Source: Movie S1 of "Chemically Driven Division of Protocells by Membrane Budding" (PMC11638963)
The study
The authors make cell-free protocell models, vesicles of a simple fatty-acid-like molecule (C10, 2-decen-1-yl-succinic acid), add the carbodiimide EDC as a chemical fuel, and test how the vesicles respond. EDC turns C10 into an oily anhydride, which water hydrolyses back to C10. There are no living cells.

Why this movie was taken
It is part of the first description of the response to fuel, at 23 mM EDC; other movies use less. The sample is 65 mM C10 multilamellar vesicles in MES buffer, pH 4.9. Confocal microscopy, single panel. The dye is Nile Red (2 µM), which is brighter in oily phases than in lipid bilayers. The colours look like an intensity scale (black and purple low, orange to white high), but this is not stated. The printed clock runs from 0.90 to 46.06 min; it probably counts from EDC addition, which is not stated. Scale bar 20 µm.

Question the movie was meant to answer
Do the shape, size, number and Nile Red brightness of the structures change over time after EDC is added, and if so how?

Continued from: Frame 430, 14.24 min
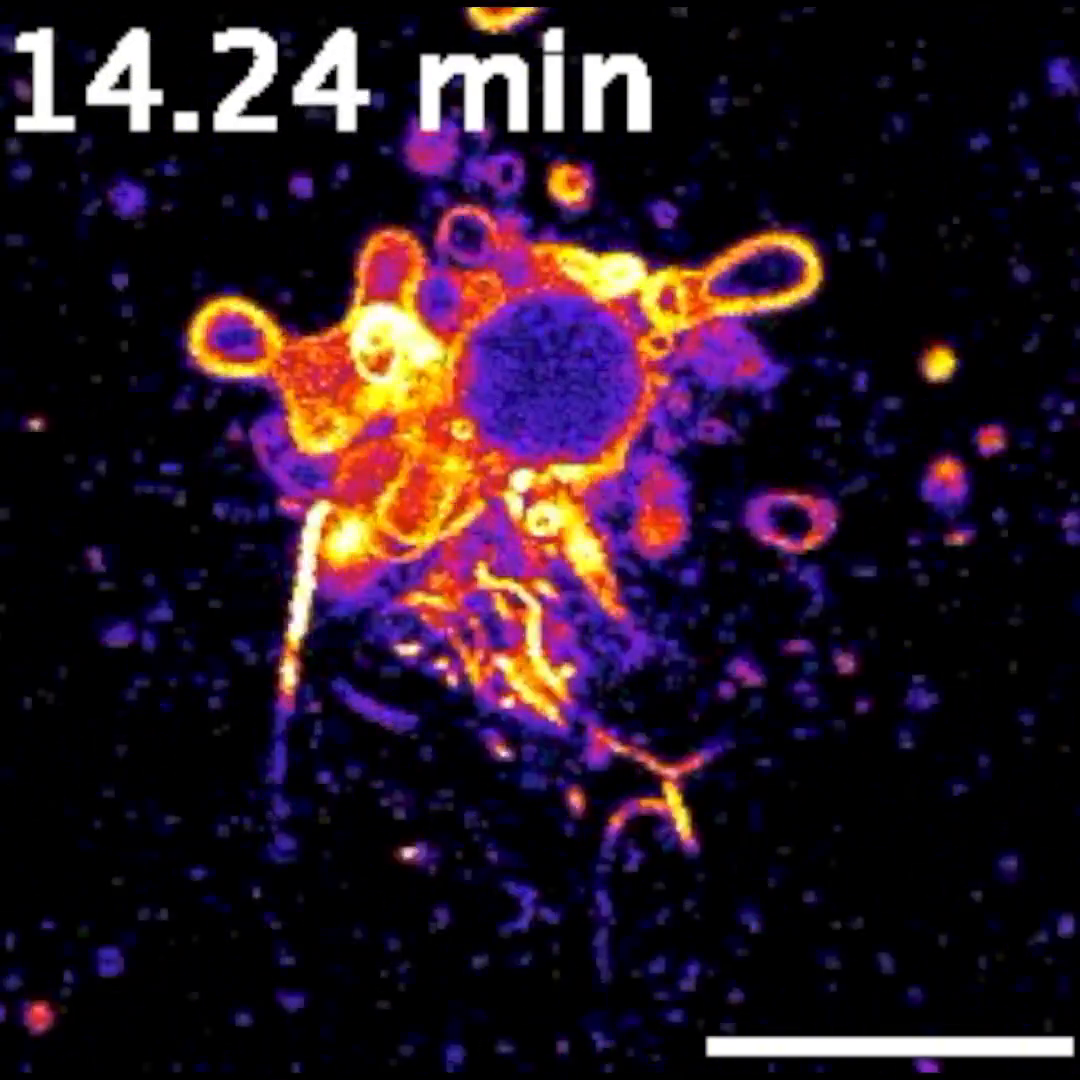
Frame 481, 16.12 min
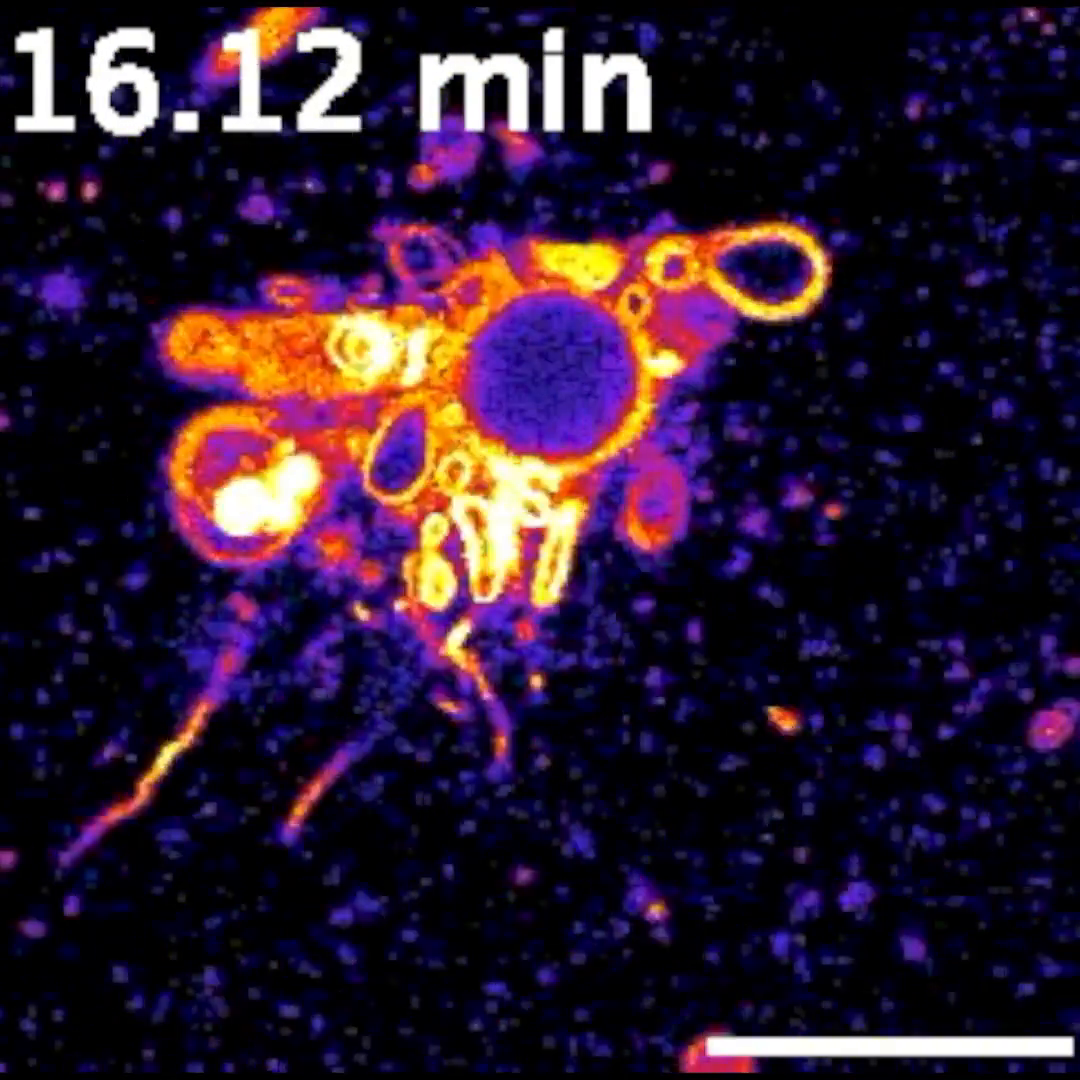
The C10 membranes keep swelling and remodelling around a core that stays dim and about 9 µm wide. Its earlier slight widening has not lasted, so focus explains that better than the water uptake I suggested.

A vesicle enclosing a saturated, tadpole-shaped Nile Red body is visible from about 14.5 min. It initially tapers into the long tubule, so membrane may be flowing between them. It widens from about 6 to 8 µm as its contents become lobed, plausibly as water enters and lamellae fold or unpack inside; a focus shift could contribute. Below the core, blunt, thick-walled fingers become prominent, as expected for myelin-like growth of hydrating stacks.

A filled, saturated sphere rises into view by 14.46 min and stays near 3.5 µm, with fluctuations, until about 15.0 min. It then reads as less than 2 µm by 15.82 min and loses saturation by 16.12 min. Because its width went up and down first, a droplet or dense lamellar body drifting out of the optical section explains this better than hydrolysis of residual oil. The collar's bulb on the same side repeatedly fills and fades, which also looks like focus change rather than cycles of filling.

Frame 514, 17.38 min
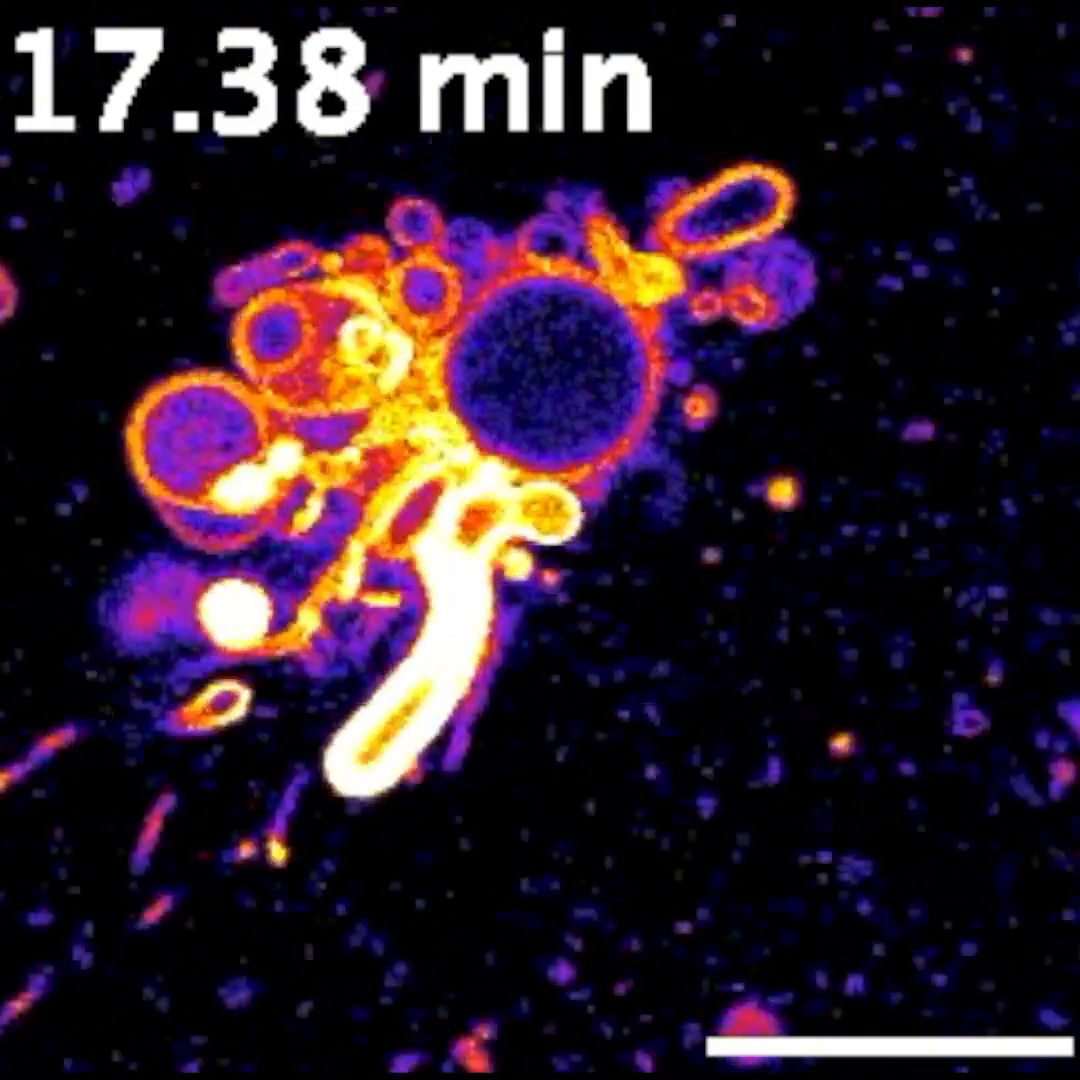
The C10 stacks now include a coarse, myelin-like tube that swings through the plane. The thick-walled fingers below the core give way at 16.58 min to a saturated, bent tube about 10 µm long. By 16.82–16.94 min it is foreshortened to a rounded, ring-like body, and by 17.38 min it spans about 15 µm and is nearly 4 µm wide with a narrow lumen, as expected of many concentric bilayers. Hydrolysed C10 may feed such a tube, but because it had just been seen nearly end-on, the 5–6 µm advance of its tip in the last 13 s is probably mostly tilting into view rather than growth.

The core jumps from about 9 to 11 µm and its interior darkens between 16.94 and 17.04 min, just as the background speckle drops and other vesicles sharpen. In the paper's wider-field movie of the sample (Movie S2), neighbouring cores darken together at the matching moment, so a change of focal plane toward the equators fits better than swelling. Earlier core sizes were therefore underestimates, and much of the core's earlier dim signal was probably light from membrane above or below it.

The filled sphere that had faded returns to about 3.5 µm by 16.48 min beside the lobed body, confirming that its earlier narrowing was focus. A saturated strand joins the two at 16.58 and 16.70 min. The connection is lost by 16.94 min, through detachment or defocus. That strand and the body's small lumen suggest partly lamellar material reaching beyond the vesicle I described as enclosing it.

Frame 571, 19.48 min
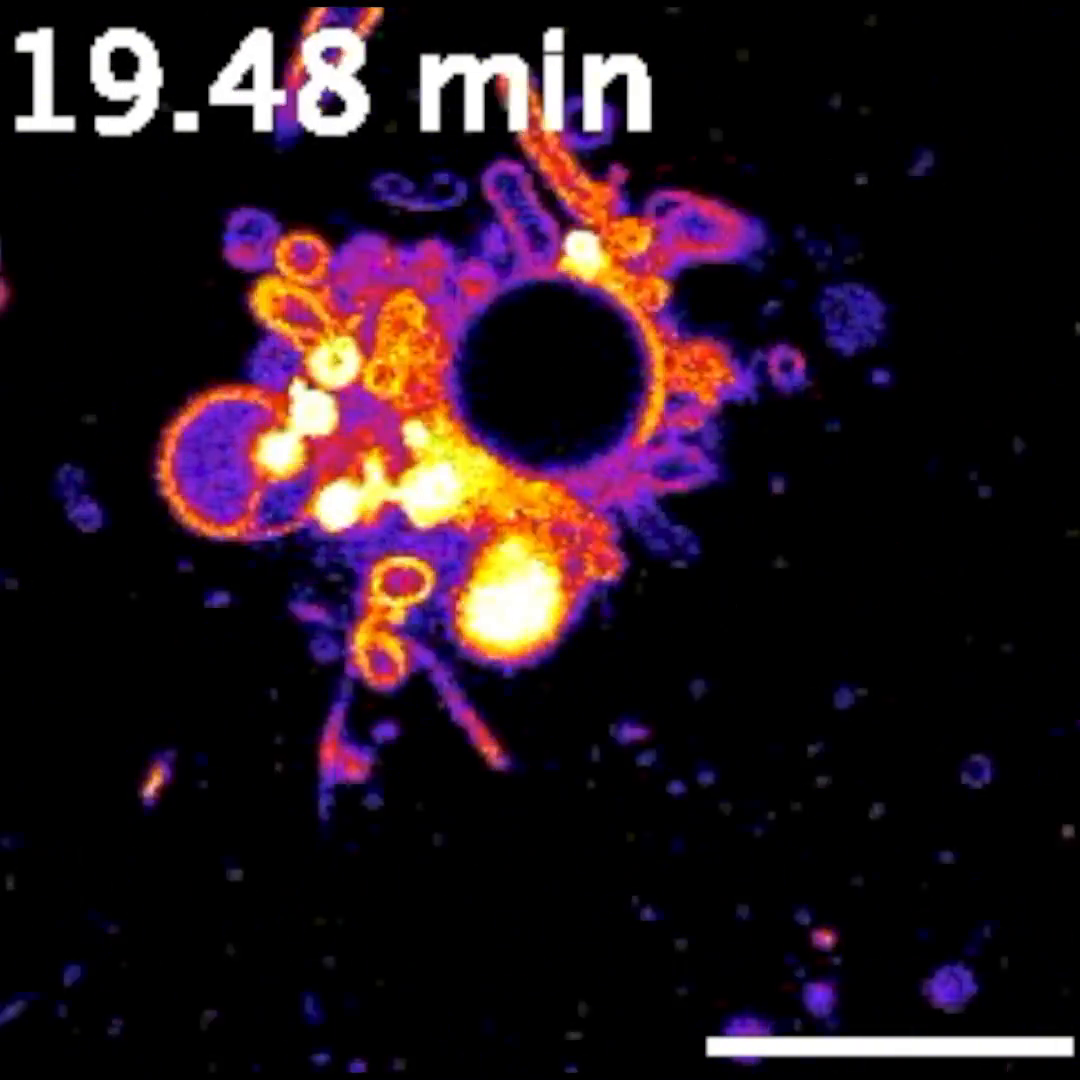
The C10 tube reaches its greatest visible length, then folds up on itself within seconds. It spans about 20 µm by 17.70 min, looks shorter near 17.93 min as its tip swings toward end-on, and is again about 20 µm long from 18.50 to 18.60 min. These swings mean its lengthening cannot be read simply as growth. By 18.72 min, about 7 s later, it has collapsed into a short folded mass, and by 18.82 min it is a compact body about 10 µm wide with internal partitions, which rounds to about 7 µm by 19.18 min. An end-on tube would look only 4–5 µm wide, so coiling fits better than tilt alone. A cylinder that size would also pack into a sphere of roughly 8 µm, so little material need be lost. Adhesion between bilayers, or uneven hydration, could drive the coiling. The later softening may be defocus.

The core's interior falls close to background while the neighbouring bulb's lumen stays visible, so it is now better read as a water-filled compartment than as residual oil.

The free sphere stays saturated and near 3.7 µm until 19.05 min, narrows slightly by 19.28 min, and is lost by 19.38 min, too fast for hydrolysis and as expected for a body leaving the focal plane.

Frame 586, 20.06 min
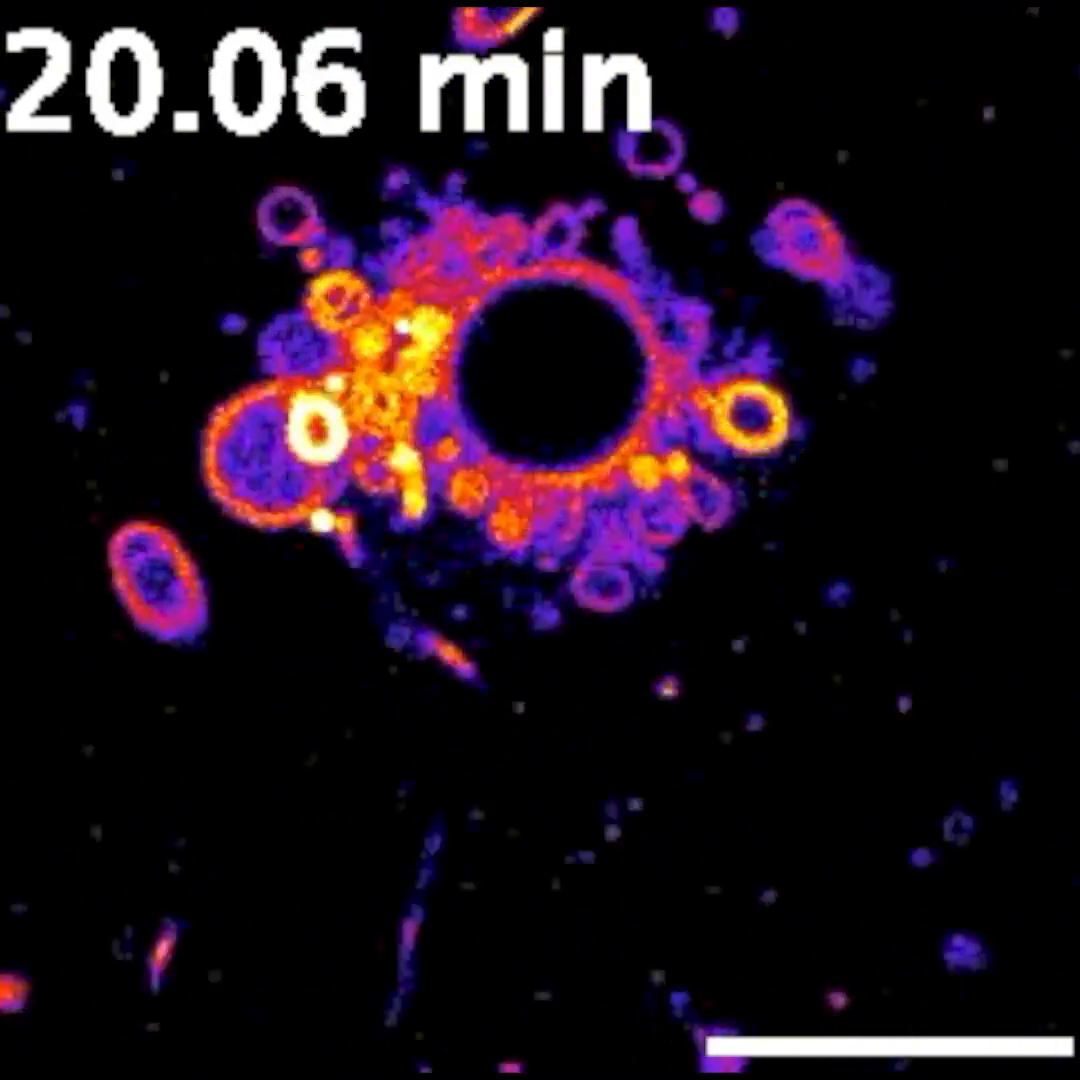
The C10 assembly is losing its densest lamellar material from this plane while a dark, water-filled-looking compartment stays intact at its centre. The core remains about 10.5 µm wide, and its membrane coat is now visible as a continuous rim on all sides, strengthening the reading of a giant thick-walled vesicle rather than residual oil.

The coiled body drops out of saturation by 19.62 min and is gone by 19.84 min. Unpacking or hydrolysis in about 20 s should leave debris or daughter vesicles, and none are clear, so movement out of the optical section is likelier. The long lower tubule's connection to the cluster is likewise lost after 19.84 min, by breakage or defocus.

Beside the core, two vesicles shift along the rim until 19.84 min; by 19.94 min only one remains, enlarged from about 3.6 to 4.2 µm. Fusion would fit, but no merger is resolved. Near the left bulb, a filled, saturated body appears as a thick-walled ring from 19.94 min, through a lumen opening with hydration or a stack turning end-on.

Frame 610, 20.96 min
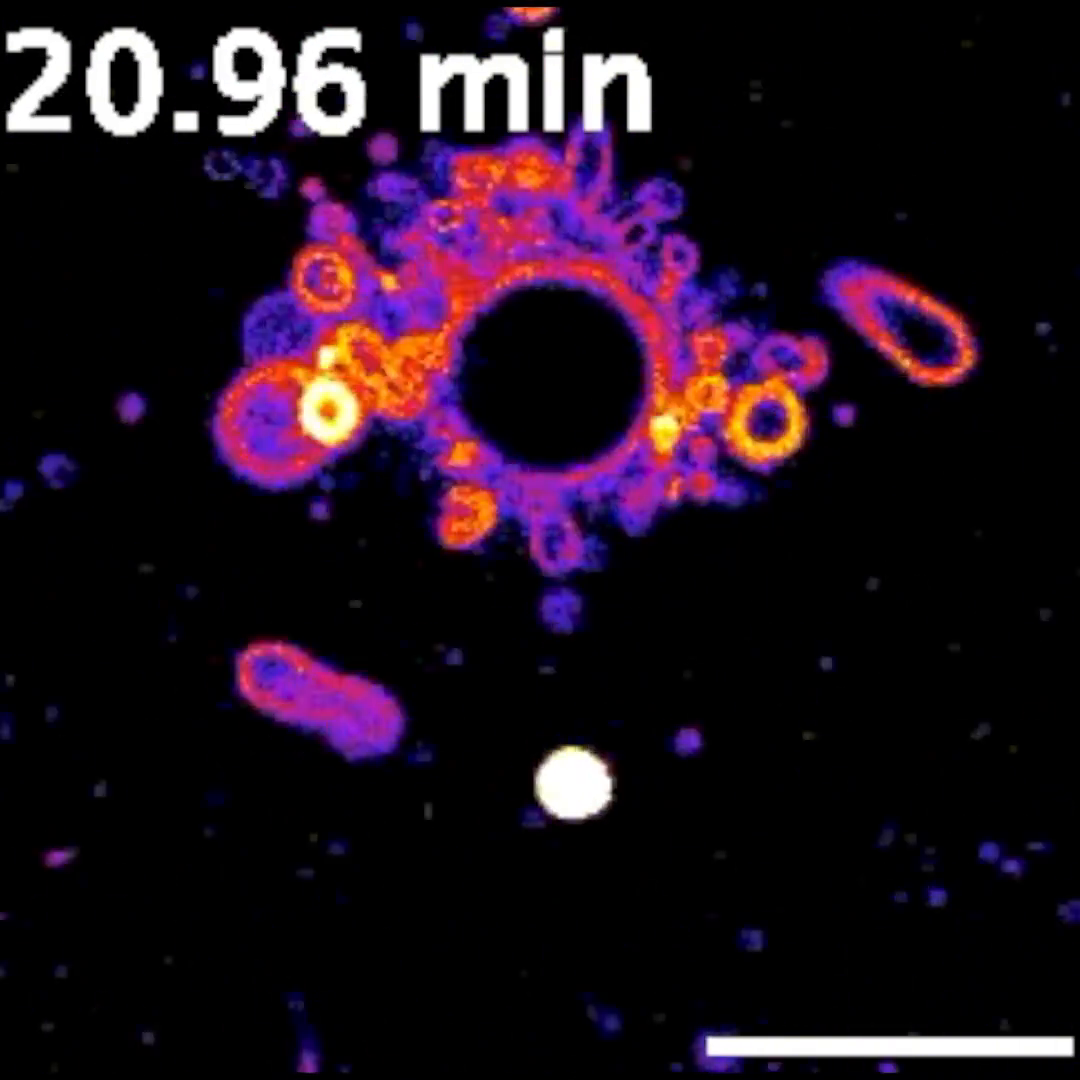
The C10 assembly has mostly stopped changing in bulk and is now a set of stable, flexible membranes that move and rotate. The giant compartment stays about 10.5 µm wide, and the enlarged vesicle beside it persists without another merger. The densely stained patch next to the left bulb resolves by 20.38 min into a serpentine, folded tube, consistent with packed myelin-like lamellae. Two free vesicles show now one rounded end, now a hollow elongated profile, so they are probably closed tubes tumbling through focus rather than growing. Tubule segments likewise vanish and return, favouring defocus over breakage for the lost connection I noted.

A dim spot seen at 20.52 min becomes a saturated, filled 4 µm sphere by 20.82 min, most simply by entering the optical section. Its smooth outline suits residual anhydride oil. However, the larger first sphere had dimmed by 3.26 min, and surface-limited hydrolysis should consume smaller droplets sooner, so a dense lamellar body remains possible.

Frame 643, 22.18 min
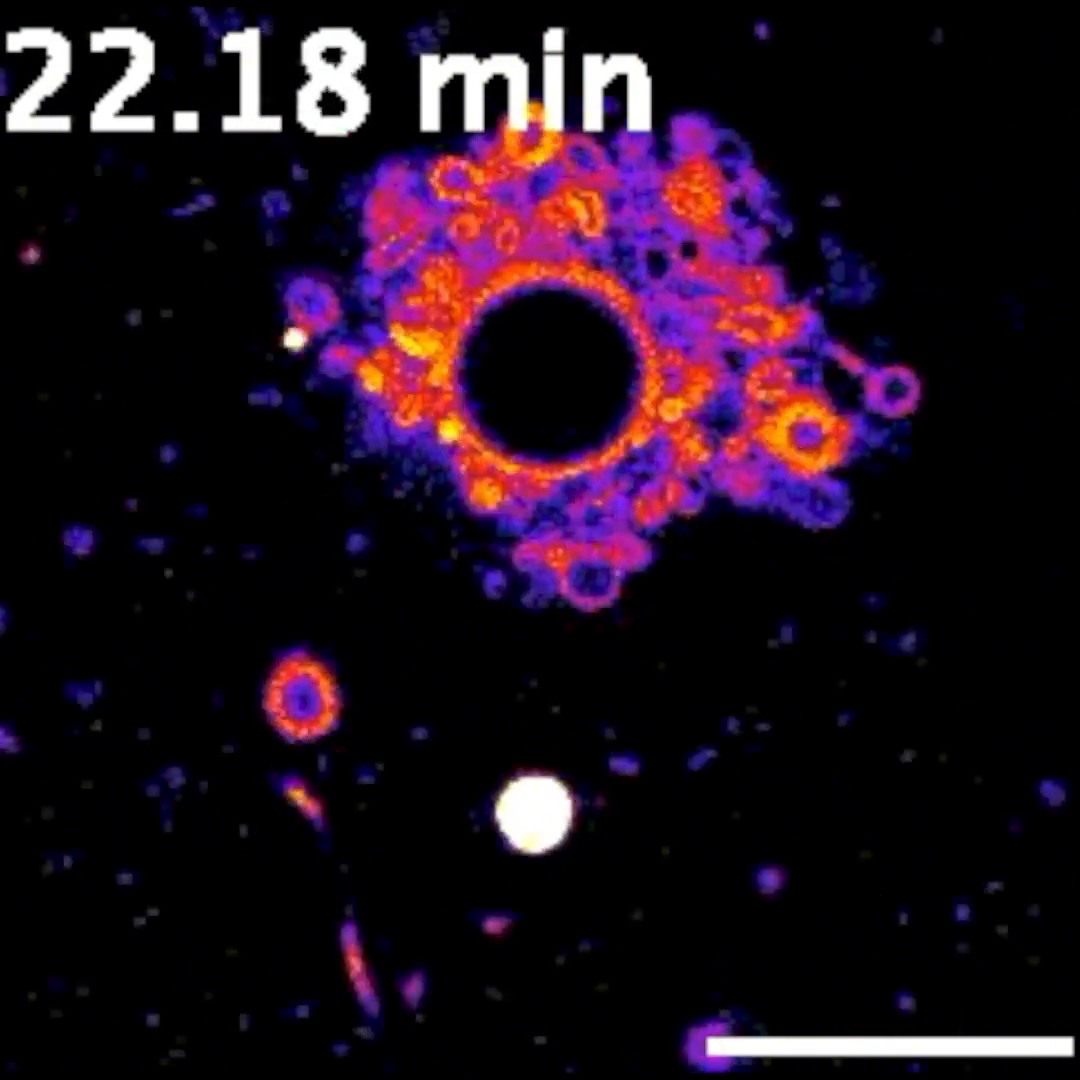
The C10 membranes keep turning and tumbling around a stable giant compartment, so most changes here look like a new view of the same assembly rather than new chemistry. On the compartment's left, the bulb and its densely stained folded tube leave the plane by 21.42 min; mainly after that, the collar's upper-right and lower sides fill with small vesicles and folded lamellae. Rotation of the cluster would explain both, though some new budding cannot be excluded. The dark lumen narrows slightly, to just under 10 µm, as its rim thickens, which fits a section off its equator.

The free elongated vesicle below fades, then returns by 21.64 min as a thick-walled oval about 4 µm across, supporting a closed tube seen end-on. By 22.18 min a 3 µm vesicle appears tethered to the collar by a thin strand.

The saturated sphere stays near 4 µm and fully bright. The first droplet fell from saturation to a dim core within about 4 min, so a droplet of the same oil formed at the same time should have dimmed long ago. It is therefore slowly hydrolysing oil or a dense lamellar body.

